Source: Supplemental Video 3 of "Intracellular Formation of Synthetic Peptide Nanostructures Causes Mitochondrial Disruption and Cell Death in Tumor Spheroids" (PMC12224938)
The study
The authors treat MDA-MB-231 human triple-negative breast cancer cells, in 2D culture and as tumor spheroids, with "iso peptides" carrying a cell-penetrating TAT sequence. These are designed to be converted by glutathione in the cytosol into linear peptides that can self-assemble. The authors test what this does to the cells.

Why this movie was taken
It is a live-cell view of mitochondria during treatment, using a dye as well as the genetically encoded label of another movie. 2D-cultured MDA-MB-231 cells were stained with MitoTracker DeepRed (most likely the red channel) and given iso peptides 1a and 1b (5:1, 50 µM total). Cyan is Coumarin 343, the fluorophore on 1b; it marks peptide whether assembled or not. Single panel, confocal. The printed clock (h:min:s) runs from 0 to about 2 h 18 min. The exact moment of peptide addition is not stated; the scale bar has no printed length. The channel assignment is inferred from the text.

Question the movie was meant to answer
Does the peptide signal in the cells change over time, and does the mitochondrial staining change with it?

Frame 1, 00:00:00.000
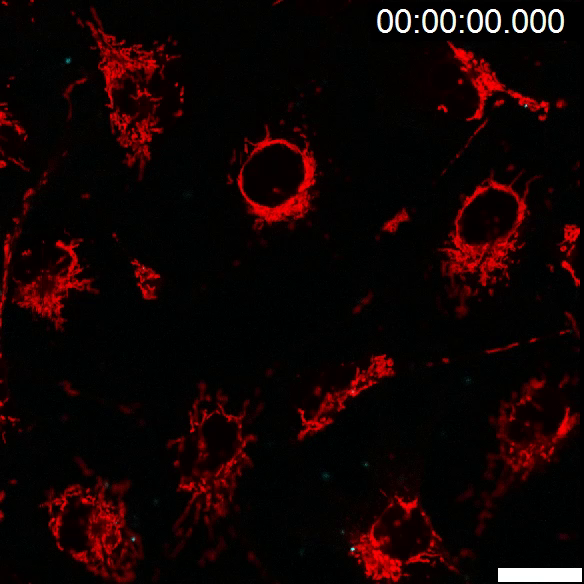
These MDA-MB-231 cells carry extended, well-energised mitochondria, and almost no peptide signal is detectable in them yet. MitoTracker DeepRed enters mitochondria because their inner membrane is negative inside, and then partly binds protein thiols. Its strong, sharply confined staining therefore suggests the membranes were polarised at loading, but it is not a pure live readout of potential.

The mitochondria form threads and branching networks. In two cells they pack tightly around a dark, unstained nucleus, with a denser mass on one side, and in others they spread loosely. Single files of mitochondria run out along thin processes, as expected for organelles carried on microtubules in these elongated, migratory cells. Such networks normally remodel by fusion and fission, and loss of potential or calcium overload typically fragments or swells them.

The experiment asks whether that order survives the peptide. TAT should bring the iso peptides in, by endocytosis or direct crossing, and millimolar cytosolic glutathione should then convert them to the linear, assembling form. For now coumarin appears only as sparse specks, some beside mitochondria and others apart from them. These could be peptide aggregates, surface-bound material or early endosomes, and coumarin alone cannot show whether the peptide has assembled.

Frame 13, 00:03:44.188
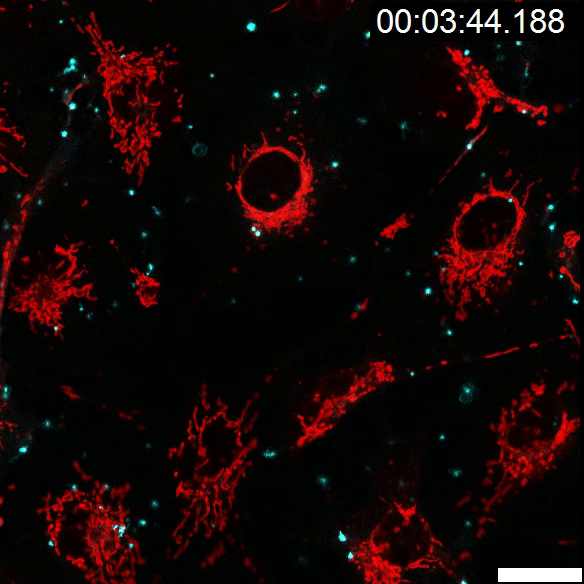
The peptide has now reached the cells and is collecting at discrete sites. Coumarin puncta appear within the first minute or so, then multiply and brighten largely in place, such as the pair below one perinuclear mitochondrial mass and the spot on a thin process. Growth at fixed spots suggests local accumulation rather than ready-made particles drifting past. In other cells, TAT's arginines bind heparan sulfate proteoglycans and cluster at the surface before endocytosis, so these puncta are probably surface clusters or early endosomes. Peptide deposited on the dish is also possible, since cell edges are unlabelled. A few faint rings suggest peptide coating a vesicle or bleb.

Most cell interiors and nuclei still lack diffuse coumarin, apart from a faint haze along one long process, so there is little sign of broad cytosolic entry, where glutathione would convert the peptide. Mitochondria remain threadlike and strongly stained, with no fragmentation or dye loss even beside puncta; their slightly crisper threads probably reflect focus.

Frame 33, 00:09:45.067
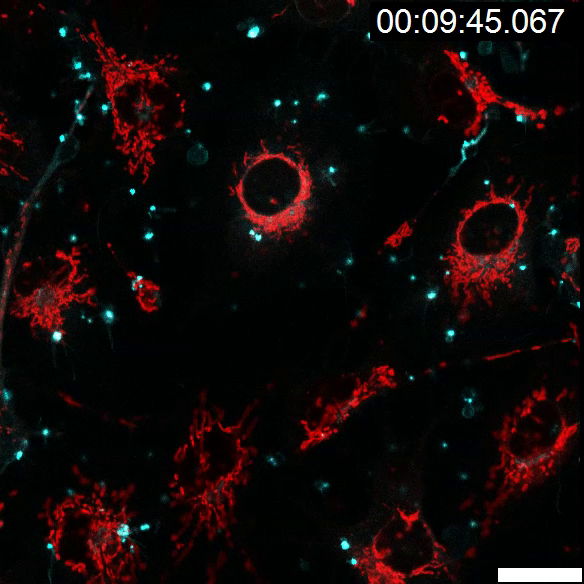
Peptide signal is now spreading from isolated puncta into the cells themselves. From about 6:45, a weak coumarin haze builds up among the perinuclear mitochondria of several cells, strongest on the side where the network is densest, while the nuclei stay dark. Small free TAT peptides often reach nuclei in other cells, so this exclusion suggests peptide that is held on membranes, in unresolved endosomes, or in assemblies too large for nuclear pores. Coumarin cannot tell these apart, but some of it may now be meeting cytosolic glutathione.

Uptake is uneven. The thin process below the Y-shaped cell labels along its length, then bends from straight to kinked by about 8:15, probably from lost tension or detachment. The mitochondrial file in its upper part is no longer visible, through either movement or focus. Fine threads now extend from some puncta, probably coated filopodia or retraction fibres, although peptide fibrils are possible.

Most mitochondria remain threadlike and well stained, so early entry has not broken up the network.

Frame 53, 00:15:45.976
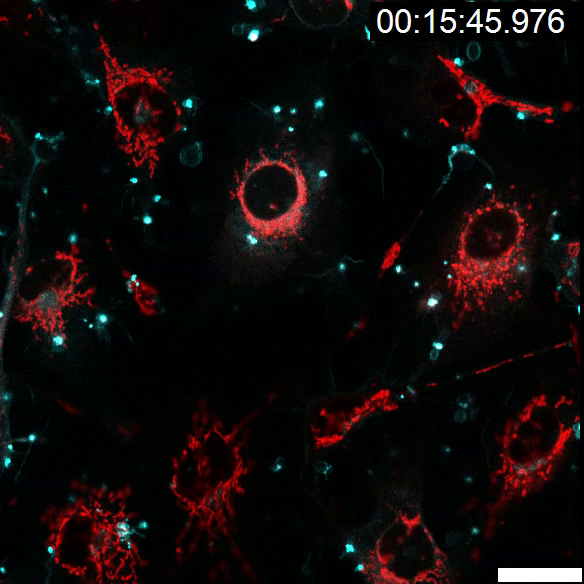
Mitochondrial order has begun to fail, and it fails one cell at a time. In the oval-nucleus cell, MitoTracker first brightens: between about 11 and 14 min its total signal rises by roughly 40% while the threads are still visible, a haze fills the cytoplasm and the nucleus brightens too. By 15:45 the signal is falling, and the perinuclear ring and the mass below have become separate granules. Neighbours show no such flash, so focus is an unlikely cause; dye leaving partly depolarised mitochondria, and perhaps shining more brightly once diluted, would explain it. Such rapid beading fits calcium entry or osmotic swelling, with or without Drp1-driven fission; photodamage also remains possible. Most neighbours keep threads, although the round-nucleus cell's dense side looks less crisp and hazier.

Coumarin climbs around the round-nucleus cell but is nearly level in the failing cell during its flash, while both nuclei stay dark. The cell with less visible peptide therefore fails first, so peptide load alone does not set the timing.

Cell extensions are giving way too. The labelled process on the left shortens away from the upper-left cell, and the kinked one below the Y-shaped cell collapses into a loop, consistent with lost adhesion or cytoskeletal support. Threads on puncta swing between positions, so they are flexible and only partly anchored.

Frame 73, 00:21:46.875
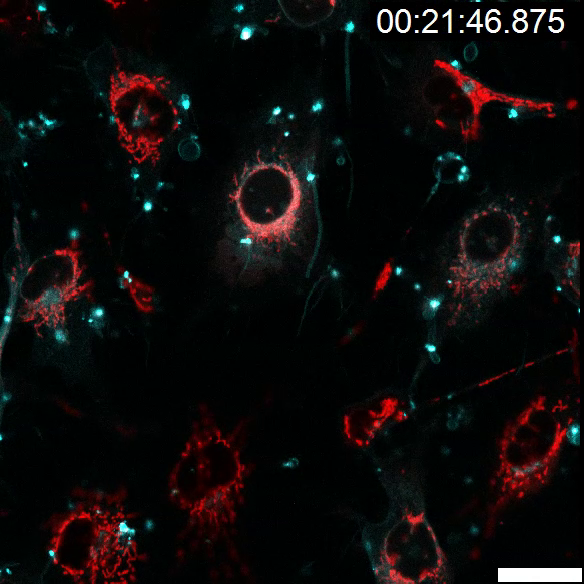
The oval-nucleus cell is moving from mitochondrial fragmentation to loss of the dye itself. After its brief flash, its MitoTracker signal falls by more than half across this interval, while coumarin around the nucleus rises only moderately and still spares the nucleus. Neighbours stay bright and its granules remain resolvable, so bleaching or defocus alone is unlikely; this strengthens the case for depolarisation with dye leakage. The left cell shows a milder version, with paler mitochondria and more coumarin around its nucleus. The round-nucleus cell gains both signals diffusely, its MitoTracker peaking near 19 min, and it keeps its perinuclear mass. Peptide build-up and dye loss are therefore not tightly locked in time. Increased membrane permeability could link the two, but this is not tested here.

Cells also continue to retract. The spindle-shaped cell pulls in its far end and crowds its mitochondria together, probably by actomyosin contraction or lost adhesion, and the left process shortens, leaving coumarin-positive remnants. The cell between it and the lower-left cell likewise draws its long mitochondrial threads in around its nucleus and dims, yet its coumarin stays near background, so retraction does not need visible peptide inside. Longer, thicker coumarin strands now lie beside cells; they may be membrane tubes, retraction fibres or peptide fibres.

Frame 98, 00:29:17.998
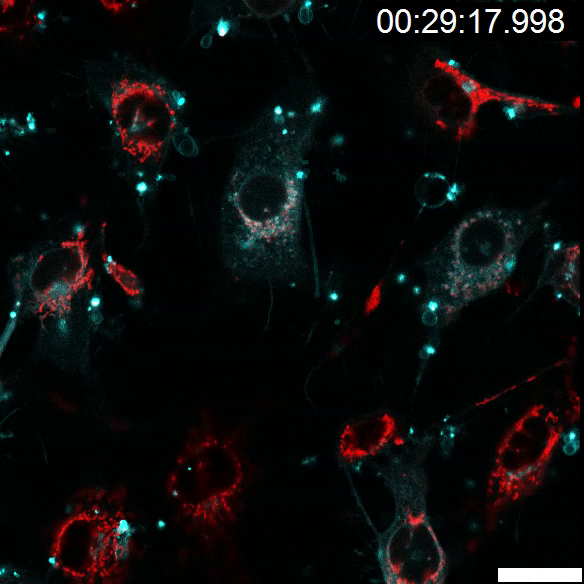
The round-nucleus cell now follows the oval-nucleus cell into mitochondrial failure, about eight minutes later. Its MitoTracker haze and perinuclear mass decline from about 21 min and steeply after 24, while the network breaks into granules. The same sequence of brightening, haze, beading and loss in a second cell supports depolarisation with dye release. Its coumarin had already built up before this: around the nucleus it is nearly level while MitoTracker more than halves, and farther out the smooth haze turns speckled without brightening. Peptide entry therefore comes before dye loss here. Because the MitoTracker haze also fades, dye probably leaves the cell too, so the plasma membrane may be leaky, though this is untested.

Coumarin still largely spares the nuclei, but faint patches inside the oval nucleus and that of the lowest cell could be nucleoli. Other work is mixed: a dimeric TAT stains nucleoli once it reaches the cytosol [PMC6165022], whereas plain TAT stayed in cytosolic dots in HEK293 cells [PMC6109075]. Most other cells keep bright mitochondria. The lowest cell keeps a dimmer perinuclear ring despite coumarin in its cytoplasm, so peptide entry alone does not bring immediate dye loss.

The loop below the Y-shaped cell rounds into a smooth, coumarin-rimmed bubble, and similar rings enlarge beside other puncta. They are probably swelling membrane blebs, formed where cortex attachment weakens or water enters.

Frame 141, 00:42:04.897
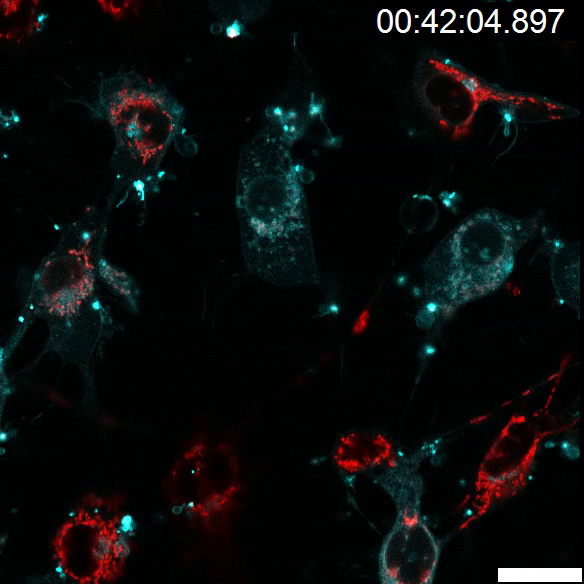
Mitochondrial failure is spreading to more cells, and each loses most of its dye within about ten minutes once it starts. In the small spindle-shaped cell beside the left cell, coumarin builds up first, from before 30 min, and MitoTracker then falls by more than half between about 33 and 39 min. The cell at the right edge beside the oval-nucleus cell starts slightly earlier, from about 29 min, with little further rise in coumarin. The left and upper-left cells now hold paler, granular mitochondria in coumarin-rich cytoplasm, and the lowest cell's perinuclear ring has dimmed. Such abrupt losses fit a threshold event, perhaps permeabilisation of the mitochondria or the cell, reached after peptide has already entered.

In the round-nucleus cell, where MitoTracker is almost gone, coumarin now also hazes the nucleus slightly. That weakens the earlier case for stable exclusion and suggests a leakier envelope or smaller peptide species, unless a focus shift adds cytoplasmic signal.

Y-shaped and lower-right cells still keep bright mitochondria, as does the rounded-up spindle-shaped cell near the lowest cell, so uniform bleaching cannot explain the losses. The cell to the left of that one holds only blurred, beaded mitochondria with almost no coumarin, probably because it is rounding up out of the section. The bleb below the oval-nucleus cell changes shape and fills with coumarin, suggesting a weak cortex.

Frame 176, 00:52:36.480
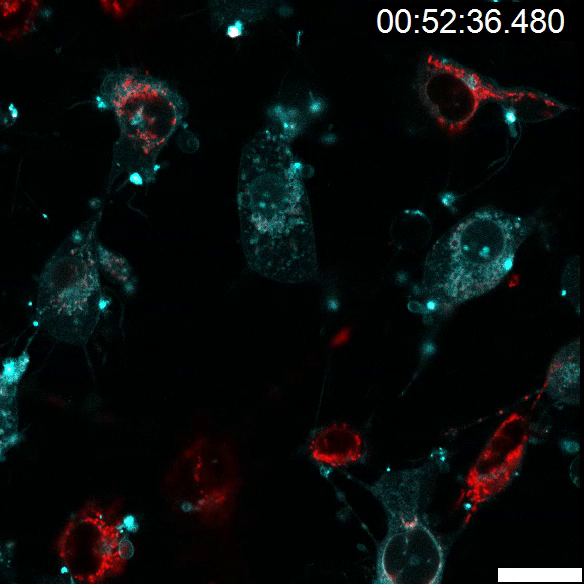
The left cell now completes the failure it began earlier: its granular mitochondria lose most of their MitoTracker between about 45 and 53 min, and its lower skirt pulls in from about 48 min. Coumarin was already in its cytoplasm and does not rise as the dye goes, so again peptide entry precedes dye loss. The lowest cell's ring fades too, leaving a rim that is mostly coumarin. A second right-edge cell, coumarin-filled, rounds into view from about 49 min. The mitochondria along the thin process leading to it stay elongated until about 50 min, then shrink to faint dots within about two minutes. Such speed supports a threshold collapse, probably permeabilisation, though focus could contribute in so thin a process.

In the oval nucleus, compact coumarin spots have sharpened and brightened, strengthening the nucleolar reading and suggesting that some peptide crosses the envelope and binds RNA-rich sites. The round-nucleus cell's cytoplasm becomes coarsely speckled, perhaps vesicles, debris or assemblies.

The Y-shaped and lower-right cells keep bright mitochondria, although the latter's look more crowded. The spindle-shaped cell beside the lowest cell is now round and moves away, its mitochondria merging into a smoother rim around the nucleus while they keep their dye, so contraction can occur without dye loss.

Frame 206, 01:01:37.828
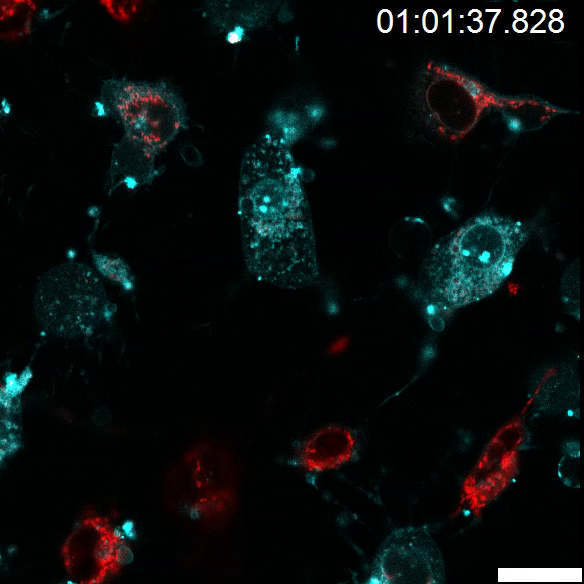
The cells that lost their mitochondrial dye are now failing structurally while peptide enters their nuclei. The left cell's last MitoTracker-positive granules fade and disperse, and from about 57 min it rounds into a disc, losing its upper attachment. Its coumarin dims to a weak haze with scattered specks and its nucleus is no longer distinct; rounding through the focal plane, peptide mixing or leakage could each explain that. The lowest cell pulls in its skirt and loses its sharp perinuclear rim by about 58 min, together with most of its remaining MitoTracker. Both probably reflect adhesion and cytoskeletal collapse. The spindle-shaped cell contracted while keeping its dye, so contraction and dye loss are separable.

The oval- and round-nucleus cells stay spread but begin a second rise in coumarin. Their nuclear signal nearly doubles within this interval, well after their MitoTracker went. Compact coumarin spots now stand out in the round nucleus too, as those in the oval nucleus enlarge. This strengthens nuclear entry and probable nucleolar binding, though assembly remains unproven.

The lower-right cell keeps bright mitochondria, some reaching along its process toward the right-edge cell. The Y-shaped cell's mitochondria turn sparser and paler around its nucleus, perhaps early decline or a focus change.

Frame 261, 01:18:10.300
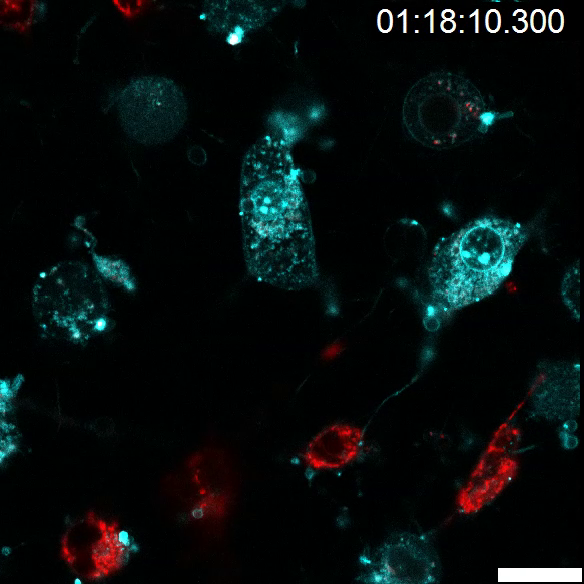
The Y-shaped and upper-left cells, two of the longer holdouts, now collapse within minutes of each other. This favours early decline over a focus change for the Y-shaped cell's paling. Its mitochondria dim further, and by about 1:10 its process retracts. It then rounds up with only scattered MitoTracker granules, while weak coumarin outlines its cell edge and nuclear envelope; the nucleus stays dark. The upper-left cell repeats the flash seen in the first failures: MitoTracker brightens by about a third and hazes over its nucleus until about 1:09, then nearly all of it is lost by 1:16. Its coumarin does not rise as the dye goes, and the cell draws in its lower lobe to become a smooth, hazy disc. Dye loss and rounding thus nearly coincide, probably through failing mitochondria and lost adhesion, although rounding also changes the section imaged.

In the already rounded left cell, coumarin gathers into bright clusters, and in the oval-nucleus cell it sharpens the nuclear rim. Nuclear coumarin keeps climbing in both early-failing cells. These could be membrane- or debris-bound peptide, or assemblies.

The lower-right cell, the rounded spindle-shaped cell and the lower-left cell retain bright mitochondria, so susceptibility still varies between cells.

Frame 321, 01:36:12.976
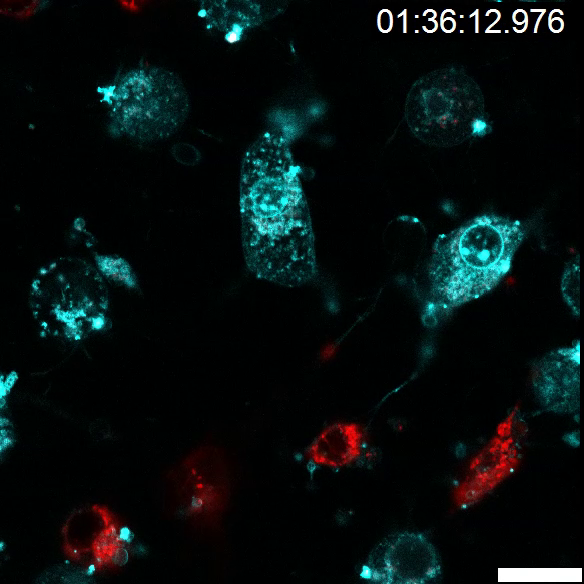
The lower-right cell, one of the last holdouts, is now losing its extension and mitochondrial order. Its process pulls back from the right-edge cell from about 1:27, leaving a stub and a mitochondria-filled bulge, while MitoTracker haze blurs its once crisp threads. Similar haze preceded dye loss in the oval-nucleus cell, so this is probably early depolarisation with dye release, though contraction thickening the cell could add blur. The lower-left cell's mitochondria also blur, and its coumarin-rimmed bleb persists. From about 1:27 a coumarin-hazed round body moves in beneath it, probably a neighbour from outside the field, so that signal should not be read as peptide filling the lower-left cell. The rounded spindle-shaped cell stays bright but clumps.

Already collapsed cells keep gathering peptide. The upper-left cell's smooth haze turns granular, and a bright cluster grows at its edge from about 1:27. In the Y-shaped cell, the nuclear outline shrinks and coumarin now surrounds and faintly enters it, consistent with nuclear condensation or a shifted section. Peptide may be binding exposed membranes and debris or assembling.

The oval- and round-nucleus cells retain their shape and probable nucleolar coumarin, which brightens only slowly; thus dye loss need not lead to rounding.

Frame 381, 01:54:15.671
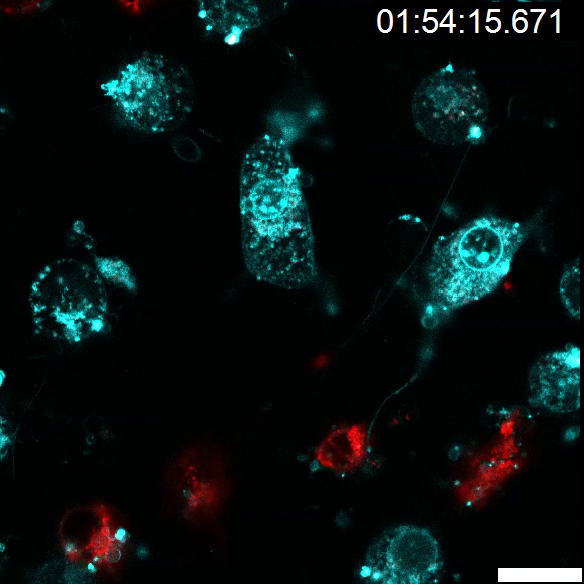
The surviving cells are still declining, while peptide keeps redistributing inside the dead-looking ones. The lower-right cell shortens further and its MitoTracker becomes a blurred, clumped mass with coumarin puncta along its edge. It has therefore lost mitochondrial order for about 25 minutes without the abrupt dye loss seen in earlier cells. Its cytoplasm has not filled with coumarin either, which fits a plasma membrane that is still largely intact. The lower-left cell's perinuclear rim thins, leaving most dye in one clump, and the rounded spindle-shaped cell stays bright.

In the upper-left cell, diffuse coumarin gives way to bright granules massed toward its edge cluster, progressively from about 1:42. Peptide may be binding collapsed organelles or assembling there. The right-edge cell rounds into a similarly granular disc. Coumarin now fills the lowest cell's nucleus evenly and the Y-shaped cell's nuclear outline blurs away, consistent with leakier envelopes, or a shifted section. The oval- and round-nucleus cells remain nearly static.

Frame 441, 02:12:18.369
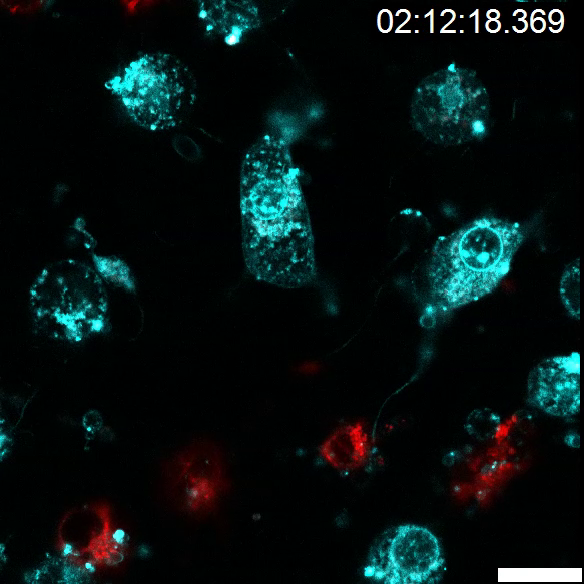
The last MitoTracker-positive cells keep deteriorating slowly rather than reaching the abrupt dye loss seen earlier. In the lower-right cell the mitochondrial mass breaks into coarser, dimmer clumps, and a coumarin-rimmed bleb swells at its narrow end by about 2:09. Blebbing suggests a weakening cortex, but the cytoplasm has still not filled with coumarin, so the plasma membrane probably remains largely intact. The rounded spindle-shaped cell and lower-left cell change little.

In dead-looking cells, peptide is still settling onto internal structures. The lowest cell's nucleus, evenly filled before, gains a sharp coumarin rim and mottled interior from about 2:03. It now resembles the oval- and round-nucleus cells, suggesting binding to the envelope and nuclear contents, although focus could contribute. The coumarin-hazed body below the lower-left cell brightens and turns granular over the same minutes, and the right-edge cell's granules also brighten, from either binding or assembly.

The long thread below the Y-shaped cell loses its upper stretch by about 2:03 and its remainder slackens, consistent with a membrane tether detaching or leaving focus.

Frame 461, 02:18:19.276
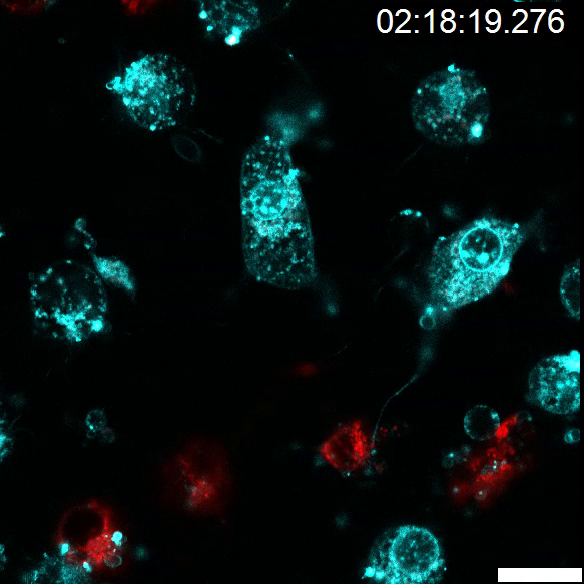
The field has nearly reached a standstill, and the clearest activity is in one of the few cells still holding MitoTracker. The lower-right cell's bleb rounds from an irregular, patchy outline into a larger, smooth sphere by about 2:16. This suggests membrane inflated by internal pressure without a firm cortex beneath it. Coumarin marks its rim but leaves the lumen dark, so peptide is probably bound to a membrane that still limits entry. The cell body behaves likewise: its mitochondria stay clumped and coumarin stays punctate. The rounded spindle-shaped cell, the lower-left cell and the blurred, coumarin-poor cell between them also keep dye.

Coumarin-filled cells keep their shapes, granules and nuclear rims, as expected once active remodelling has stopped.

Across the movie, then, peptide signal rises and mitochondrial staining falls, but cell by cell. In the failing cells that can be followed closely, peptide is already inside before MitoTracker is lost, yet the cell with the most peptide is not always the first to fail. Without an untreated control here, the movie shows association; it cannot establish cause, peptide assembly or how the cells die.

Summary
TAT should carry the iso peptides into these cells, where cytosolic glutathione is expected to convert them to an assembling form. At the start, MDA-MB-231 cells hold threadlike, strongly stained mitochondria and almost no peptide. Coumarin puncta form within minutes, probably at cell surfaces or in early endosomes, and a haze appears among perinuclear mitochondria by about 7 min.

The oval-nucleus cell's MitoTracker brightens by about 40% near 14 min, hazes the cytoplasm, breaks into granules by 15:45 and is mostly lost by 22–25 min. The round-nucleus cell follows about eight minutes later, and others between about 30 min and 1:16. Depolarisation with dye release probably explains this; in other work MitoTracker Deep Red staining is reduced by an uncoupler [PMC8361836]. Several cells also retract and round up, which suggests lost adhesion and cytoskeletal support.

In the early-failing cells coumarin rises a second time after about 50 min, long after the dye has gone, and gathers on granules, nuclear rims and probable nucleoli. By 2:18 a minority, including the lower-right, lower-left and rounded spindle-shaped cells, keep MitoTracker in blurred, clumped mitochondria, and their cytoplasm has not filled with coumarin.

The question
Yes, both signals change. Peptide signal goes from sparse specks (0:00) to puncta with haze (15:45), to granular cytoplasm with first nuclear spots (52:36) and to bright internal structures (1:36, 2:18). MitoTracker goes from threads to granules and is then largely lost in most cells, while others keep it.

The link between the two is only partly answered. In the round-nucleus, left and small spindle-shaped cells, coumarin builds up before MitoTracker falls and, in the first two, hardly rises during the fall. Yet the oval-nucleus cell fails first with less coumarin than its neighbour. Cells that keep their dye also lose about 40–60% of their total signal by 50 min and then change little, which argues against steady bleaching as the main cause. One of them, between the lower-left and spindle-shaped cells, loses its threads with almost no coumarin, probably by rounding out of the section. Without an untreated control, cause is unproven; coumarin cannot show assembly, and MitoTracker is not a pure potential readout.

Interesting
1. Failed cells end in two forms. The oval- and round-nucleus cells stay spread, with coumarin on nuclear rims and probable nucleoli, whereas the left, upper-left and Y-shaped cells round into discs. The lowest cell rounds and later gains a nuclear rim, so these may be stages or adhesion states rather than different death routes. The difference is clear, its meaning uncertain. Test with membrane-impermeant DNA dye, annexin V and caspase or RIPK inhibitors.

2. MitoTracker flashes before it is lost, clearly in the oval-nucleus and upper-left cells and more weakly in the round-nucleus cell. Release and dilution of crowded dye at depolarisation would explain it, though thickening of a contracting cell could add signal. Confidence is moderate. Test with a non-quenching potential dye and a matrix-targeted protein together.

3. Coumarin keeps accumulating and condensing after dye loss, as when the upper-left cell's haze becomes granules (1:22–1:54). Peptide may be binding debris or assembling, perhaps even after glutathione leaks out. I am confident of the redistribution, not its cause. Test with a non-convertible peptide, FRAP and correlative electron microscopy.

4. The late-surviving cells stay low in cytoplasmic coumarin, and the lower-right cell's bleb is rimmed but has a dark lumen. Resistance may come from limited entry, with an intact membrane, or from lower glutathione. Confidence is moderate for entry and low for glutathione. Test with single-cell glutathione sensors and permeability dyes.

